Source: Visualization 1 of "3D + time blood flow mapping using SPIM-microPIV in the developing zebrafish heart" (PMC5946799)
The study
The authors combine light sheet microscopy (SPIM), particle image velocimetry (tracking tracer motion between paired images) and heartbeat synchronisation to measure flow in living animals.

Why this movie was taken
It shows the method applied to the heart of one anaesthetised zebrafish larva, about 3 days old, mounted in agarose. Red blood cells (gata:DsRed) are the tracers; vessel and heart lining carries flk1:GFP. Single panel: fluorescence in grey, with calculated flow vectors as arrows. Arrow direction gives flow direction; colour gives speed (bar 0 to 2.48 mm/s; the paper says the square root of speed is displayed). Only the two in-plane velocity components are measured. Labels on the opening frame mark atrium, ventricle, ventral and posterior. Frames step through heartbeat phases (31 bins), each averaged from image pairs taken over many beats, so this is not one beat in real time. Image pairs 1.5 ms apart, z-step 8 µm. No clock or length scale bar is visible in the frames supplied.

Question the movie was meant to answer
How do the direction and speed of blood flow vary across the heart and through the heartbeat?

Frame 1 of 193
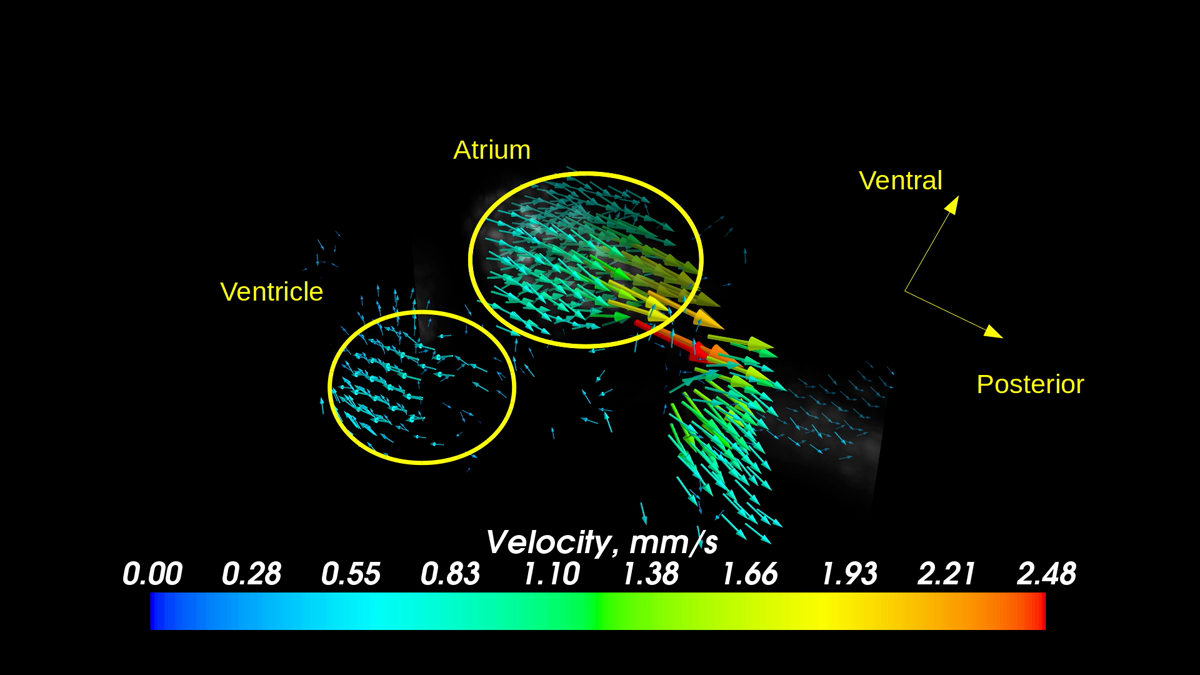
The larval zebrafish heart is a two-chambered pump in series. Normally, venous blood enters the atrium from the sinus venosus, atrial contraction drives it through the narrow atrioventricular canal, and the ventricle ejects it through the outflow tract toward the gills and body. At about 3 days the valves are still immature, and in other studies some backflow is common. Here, DsRed-carrying red cells report where blood moves, and sorting image pairs by heartbeat phase shows how filling and ejection alternate.

At this phase, the atrium is probably emptying. Blood across the chamber streams posteriorly in an ordered pattern, converges and accelerates to near the top of the scale at the posterior-dorsal edge, then slows and fans out dorsally and posteriorly, as expected when flow passes a constriction and widens. The labelled ventricle holds slower blood moving mostly anteriorly, which could be filling or weak ejection.

The fast stream points away from the labelled ventricle. It may therefore be reflux toward the venous inlet during atrial contraction, though the anatomy is too faint to identify the passage. Flow through depth is not measured, so transfer into the ventricle could be missed. Later phases should show whether this stream reverses.

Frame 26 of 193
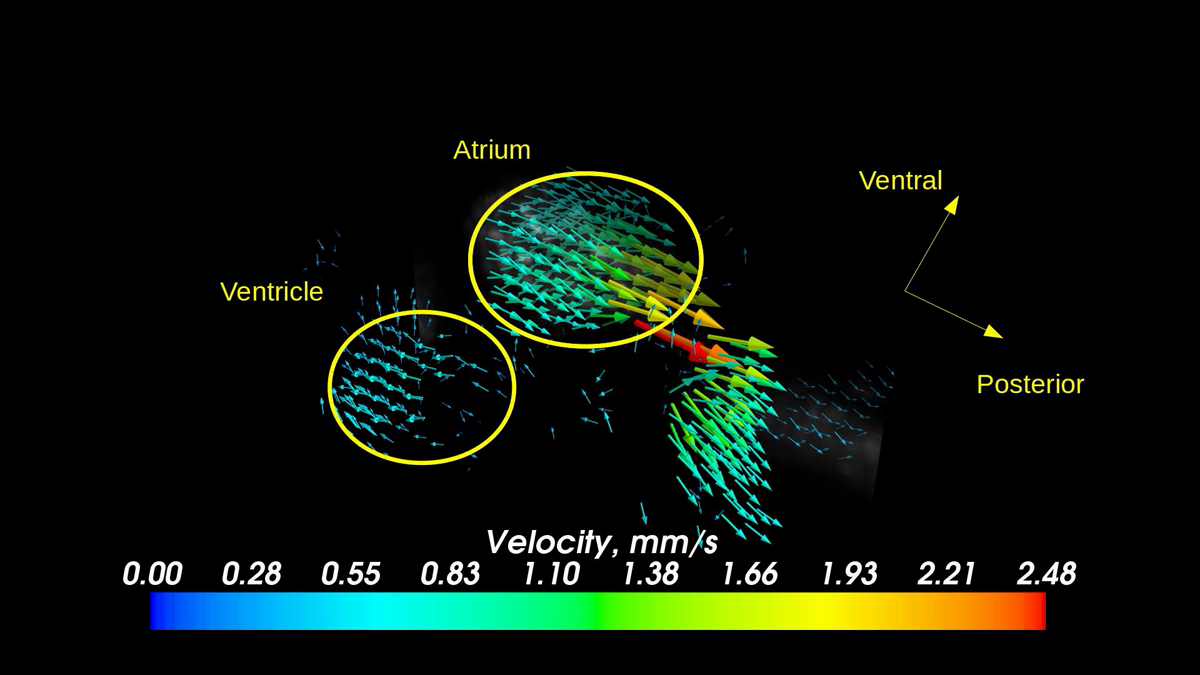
The heart shows no visible change here: blood in the atrium, the fast stream at its posterior-dorsal edge and the slower anterior flow in the ventricle keep the same directions and speeds, down to the small scattered vectors. The movie is most likely still holding its labelled opening heartbeat phase, so this is not evidence of steady flow. A beating heart should change its flow from phase to phase as its chambers fill and empty.

The interval therefore cannot settle whether the posterior stream is reflux toward the venous inlet or another path out of the atrium. That still depends on whether the stream reverses, and whether ventricular flow changes with it, once the phase advances.

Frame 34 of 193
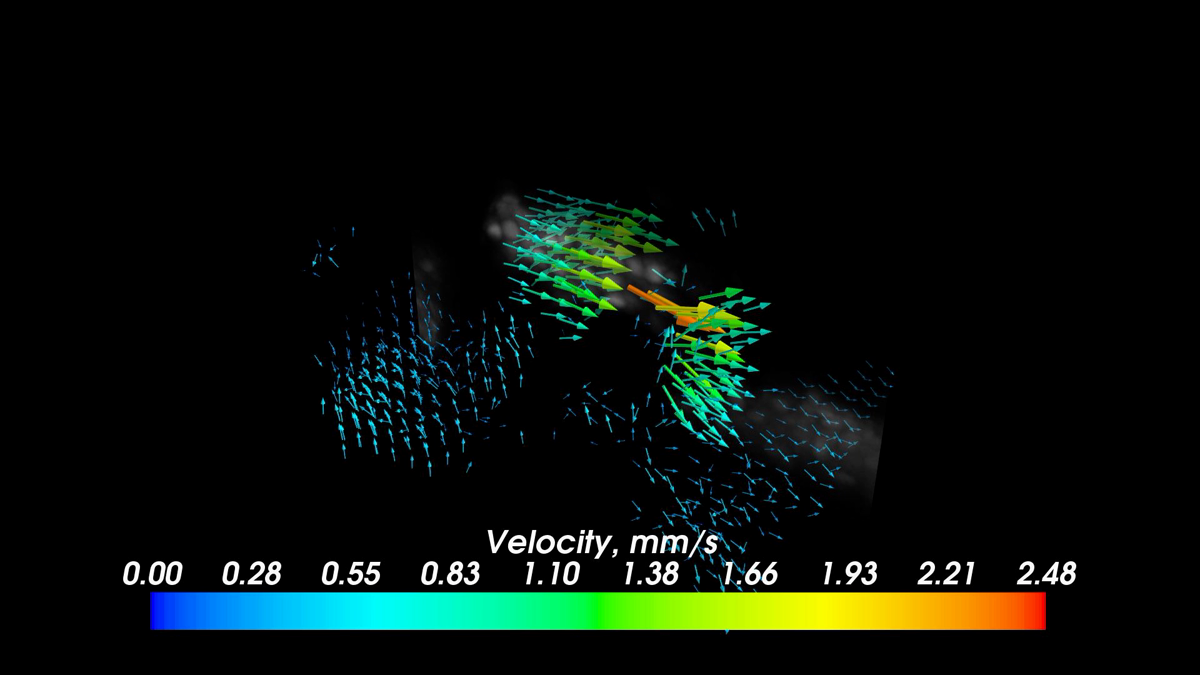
The heart has moved on to a later beat phase, and the atrium appears to be further through its contraction. Blood still streams posteriorly through it, but the moving blood now fills a smaller area, pulled in from the anterior and posterior sides, as expected if the walls are closing on a shrinking volume. The fast stream keeps its direction and eases only slightly from the top of the scale, so ejection is probably just past its peak.

Beyond the narrow passage, the blood now spreads into diverging branches, some angled ventrally and some dorsally, with slow flow beyond, like a jet opening into a wider cavity. That cavity could be the venous inlet or a receiving chamber, so reflux remains unproven.

In the labelled ventricle, slow flow has turned from mainly anterior toward ventral-anterior and spread over a wider area. This could mean filling or relaxation, but no comparably fast stream from the atrium is seen entering it in this plane.

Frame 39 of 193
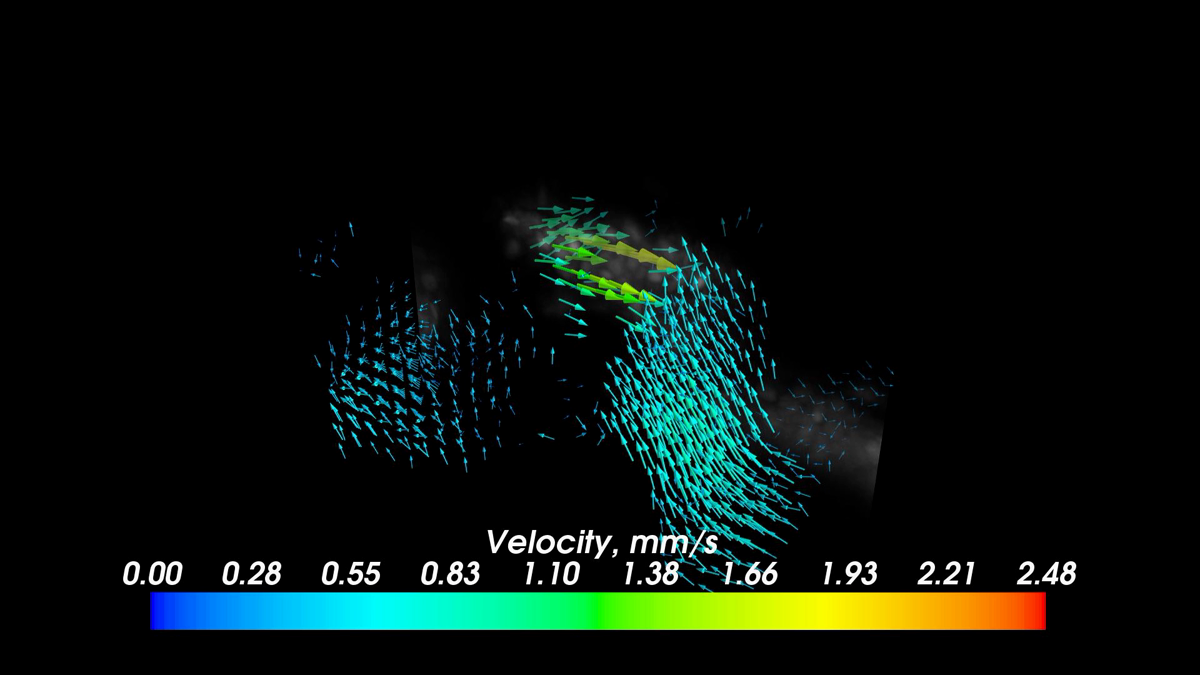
The heart has switched, within a small step of the beat, from receiving a backward jet at its venous side to drawing blood in along the same route. The jet's posterior and dorsal branches have gone. Instead, a broad, coherent stream at roughly 0.6 to 0.9 mm/s curves in from the dorsal-posterior side and runs ventrally and anteriorly. Its width and even speed suggest low-pressure refilling through a venous inlet, though displacement of the whole region could look similar.

Blood in the anterior part of the atrium still streams posteriorly, but in a narrower band with its peak down to about 1.7 mm/s, so its emptying is waning. The two streams meet almost head-on. The venous end has probably begun to relax and refill while the anterior end is still squeezing, which would let blood enter the relaxing part from both sides; the streams could also lie at different depths.

The ventricle holds slow blood over a wide area at about 0.4-0.6 mm/s. Most of it runs ventrally and anteriorly, but along its ventral side blood has begun to turn anteriorly and dorsally. The chamber is therefore well filled and may be starting to squeeze, with no strong ejection yet.

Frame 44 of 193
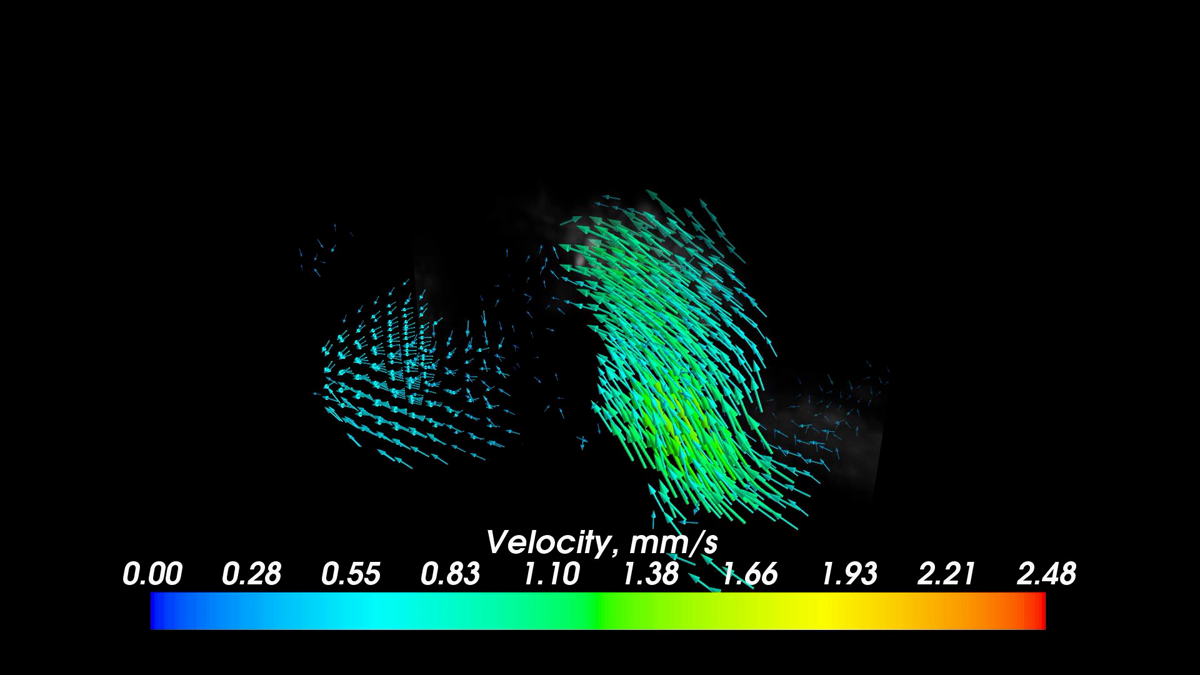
The heart has completed a flow reversal along the route of the earlier jet. The posterior stream is gone, and one broad current now sweeps ventrally and anteriorly from the dorsal-posterior side into the region it occupied. Its peak has risen from about 0.9 to roughly 1.4 mm/s, so inflow is strengthening, probably as the relaxed atrium refills from the venous side.

Blood shows no narrow, fast jet where the passage was, which argues against regurgitation through a tight valve. Reversal along one path fits an atrium that had been refluxing into its veins and now draws blood back through the same opening, although overlapping depths could hide separate paths.

In the labelled ventricle, blood (about 0.5–0.7 mm/s) now converges on the anterior tip from both its ventral and dorsal sides. That could be early ejection toward the outflow tract during atrial filling, but its low in-plane speed leaves this uncertain.

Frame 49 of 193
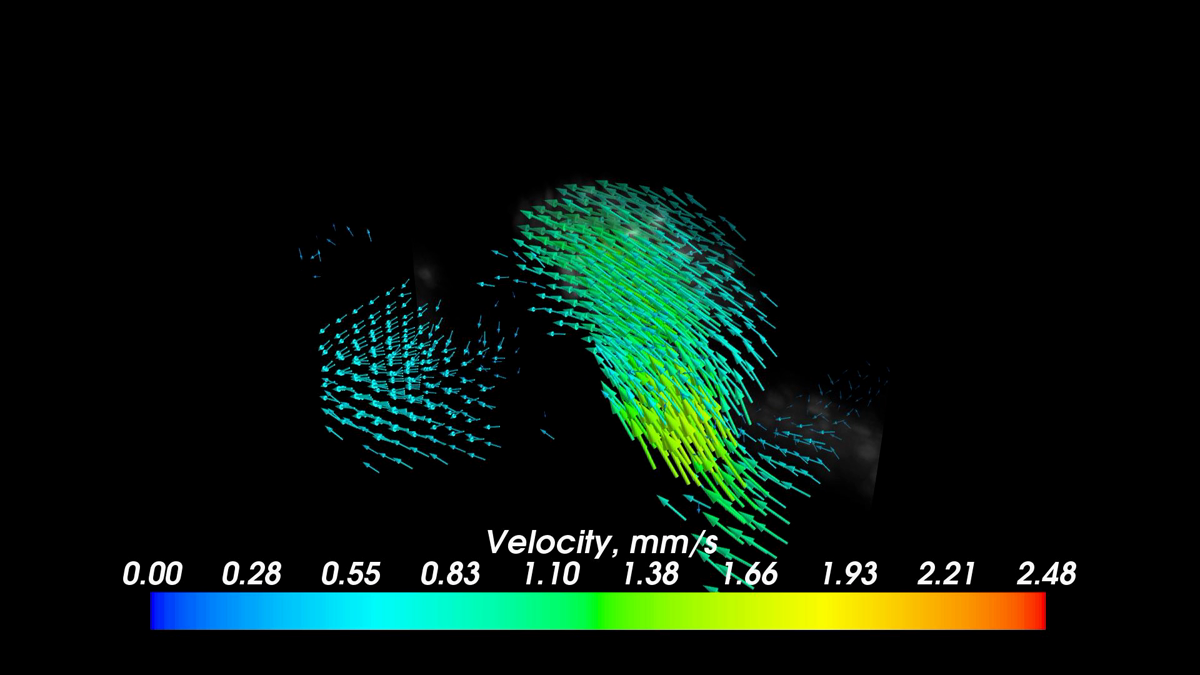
Blood is still filling the atrium, and the inflow is strengthening. The stream from the dorsal-posterior side now peaks at about 1.6 mm/s, up from roughly 1.4. It is fastest where it enters, then slows to about 0.8–1.2 mm/s as it fans out and bends anteriorly. This fits venous blood passing an inlet into a wider, relaxing chamber.

The moving blood also reaches further anteriorly, into space that held only weak, disordered motion, so the atrium is probably expanding as it fills, although the walls are too faint here to confirm it.

In the labelled ventricle, blood keeps converging anteriorly at about 0.5–0.7 mm/s, slightly faster and more ordered. Ejection during atrial filling is plausible: in other hearts, ventricular contraction can help draw blood into the atrium. No fast stream crosses between the chambers in this plane, as expected if the atrioventricular canal is closed, but the valve itself is not visible.

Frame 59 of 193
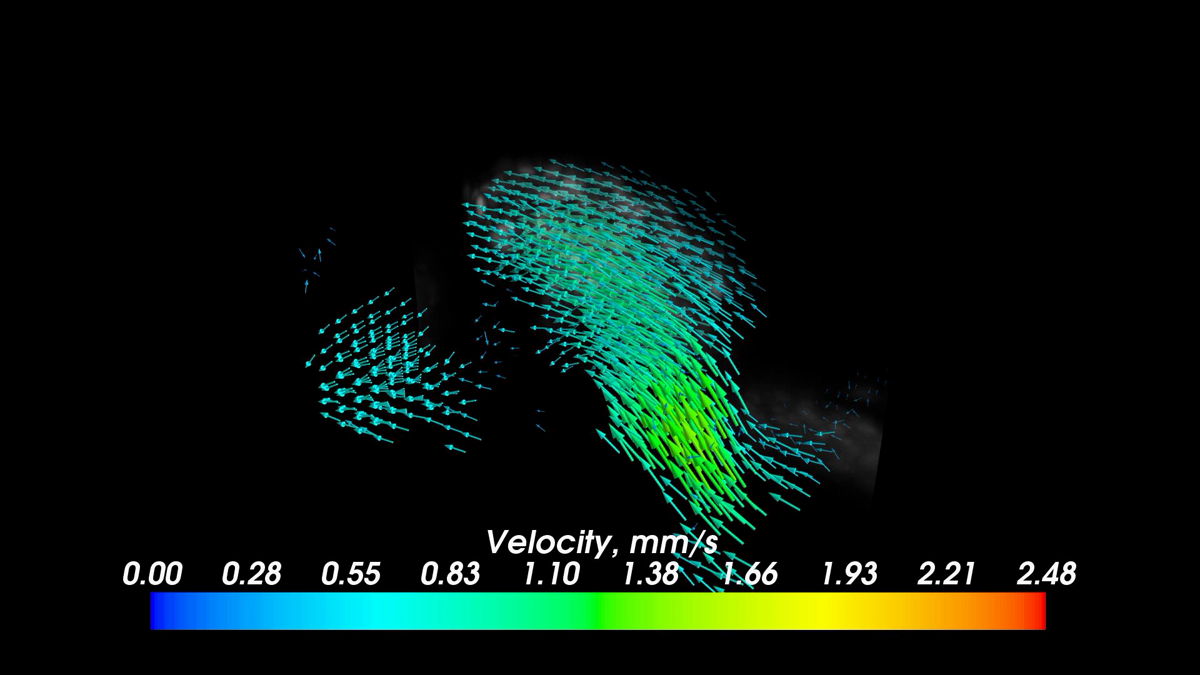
The atrium is still filling, but its inflow has passed its peak. The entering stream has slowed from about 1.6 to 1.4 mm/s without changing direction, and most blood deeper in the chamber has dropped to roughly 0.6–1.0 mm/s. Moving blood nevertheless reaches further ventrally and anteriorly, and the faint fluorescent margin there shifts outward with it. This strengthens the case for atrial expansion, although the whole heart may also be moving. Inflow probably slows as the stretching wall reduces the pressure difference driving it.

In the labelled ventricle, blood keeps converging anteriorly at about 0.4–0.7 mm/s, but the area it occupies has shrunk on its posterior and dorsal sides. A chamber closing down while its blood moves toward one end fits continuing ejection better than filling, though loss of trackable red cells could also shrink the mapped area. Still no fast stream links the chambers, so the atrium appears to be storing blood for its next contraction.

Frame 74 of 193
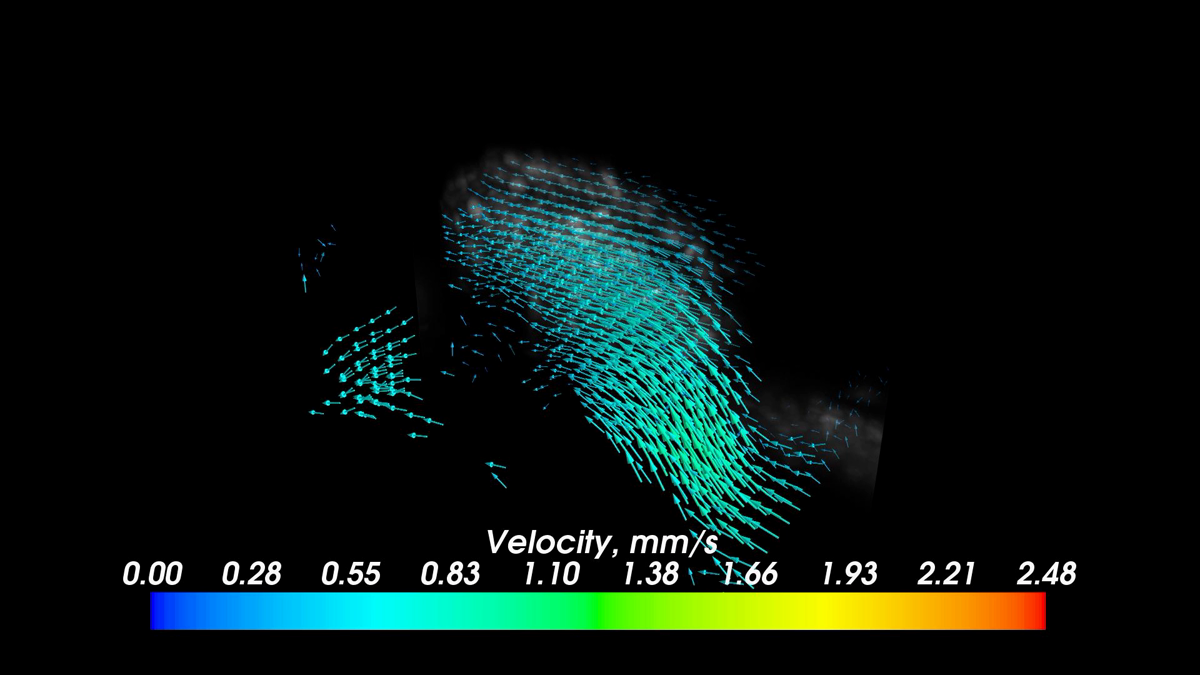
The atrium is in late filling: blood still enters from the dorsal-posterior side on the same curved path, but the inflow peak has eased steadily from about 1.4 to 1.0-1.1 mm/s, and blood deeper in the chamber has slowed to roughly 0.5-0.8. Viscosity dominates flow in hearts this small, so blood has little momentum to coast on. The decline therefore probably tracks a shrinking pressure difference between the veins and the filling atrium, and the absence of reversal suggests that atrial contraction has not begun.

The moving blood also spreads slightly further anteriorly and the entering stream is less sharply peaked, so volume inflow may have fallen less than peak speed.

In the labelled ventricle, the mapped blood area shrinks again while its anterior flow holds near 0.5-0.7 mm/s. This fits a ventricle nearing the end of ejection, although fewer trackable red cells could contribute. A few isolated vectors between the chambers are too sparse to indicate atrioventricular flow.

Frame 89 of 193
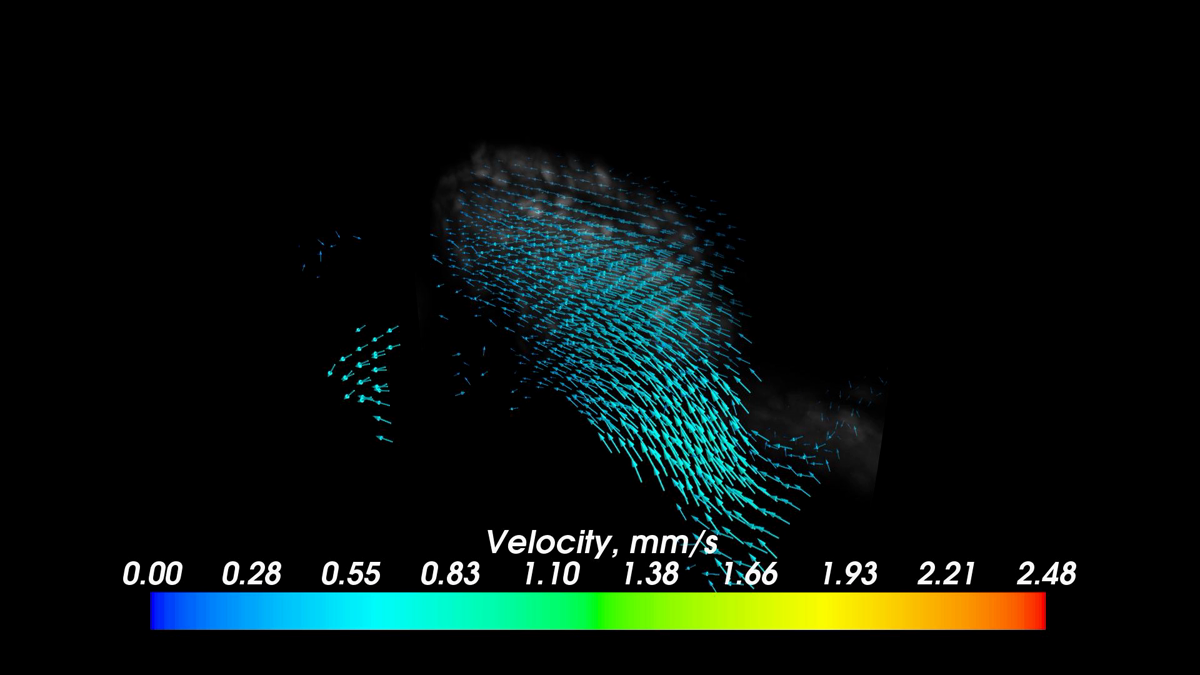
The atrium is nearing the end of passive filling. Blood keeps the same curved path from the dorsal-posterior side, but the entering stream has slowed smoothly from about 1.0-1.1 to 0.8 mm/s, and blood deeper in the chamber is down to roughly 0.3-0.6. Because speed now falls along the whole path while the stream stays about as wide, volume inflow is probably dropping too, unlike at frame 74. The fluorescent anterior-ventral margin moves out only slightly, as expected if a nearly full atrium is approaching venous pressure. With no reversal at the inlet, atrial contraction has still not visibly begun.

In the labelled ventricle, the mapped blood has shrunk to a small anterior group still moving at about 0.5-0.7 mm/s. Steady speed through a shrinking region fits the last of ejection from a nearly emptied chamber, though lost tracer signal could also contribute. The few slow vectors left between the chambers point in no common direction, so they give no sign of atrioventricular flow.

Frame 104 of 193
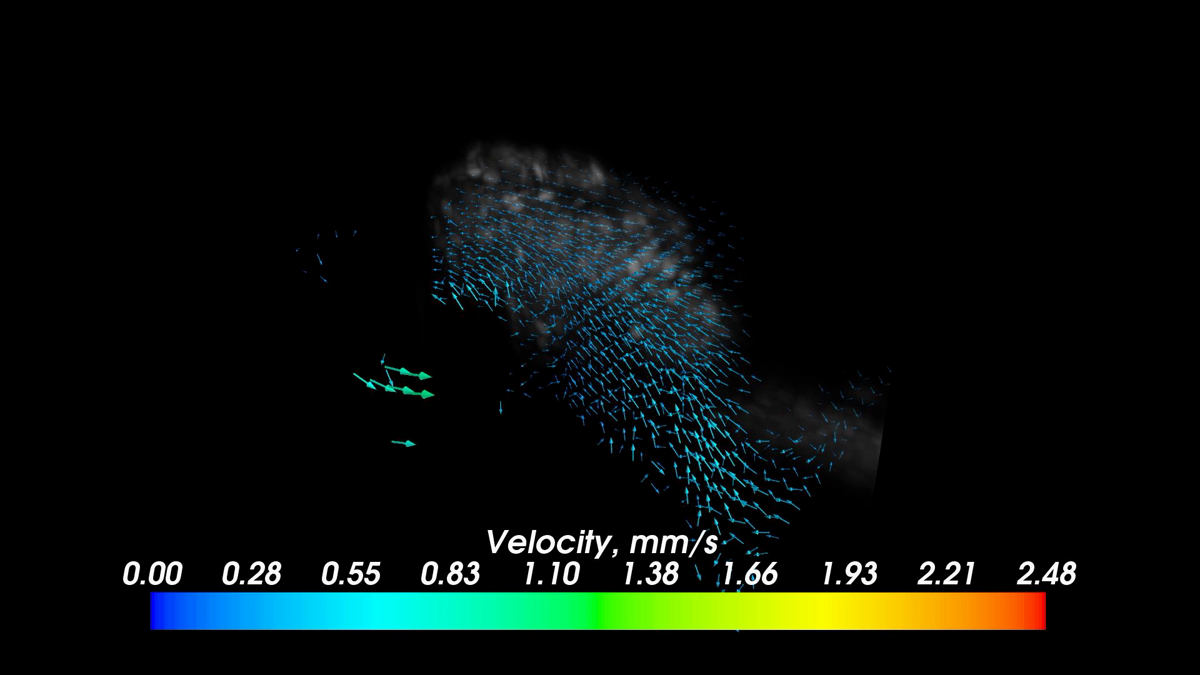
The heart is switching phase: atrial filling is nearly over and ventricular ejection appears to have ended. Blood entering the atrium keeps its direction but drops from about 0.8 to 0.5-0.6 mm/s, mostly in the last phase step. Along the chamber's dorsal edge the current breaks into slow, scattered motion, and a few vectors at the inlet point dorsally, outward. That fits near-equal venous and atrial pressure.

In the labelled ventricle, the anterior flow slowed, turned partly dorsally, then abruptly reversed to run posteriorly, toward the atrium, at about 0.9-1.0 mm/s. At the same time blood along the atrium's anterior-dorsal edge, on the side facing the ventricle, speeds up to about 0.5-0.7 mm/s and heads ventrally and anteriorly into the chamber. The two together suggest blood leaking back through the atrioventricular canal as ejection ends. At 3 days, others report flow reversal across the valves at the end of systole (PMC8284633).

Only a few vectors show the ventricular part and no continuous stream joins the two, so blood drawn back from the outflow tract, wall recoil or tracking error remain possible.

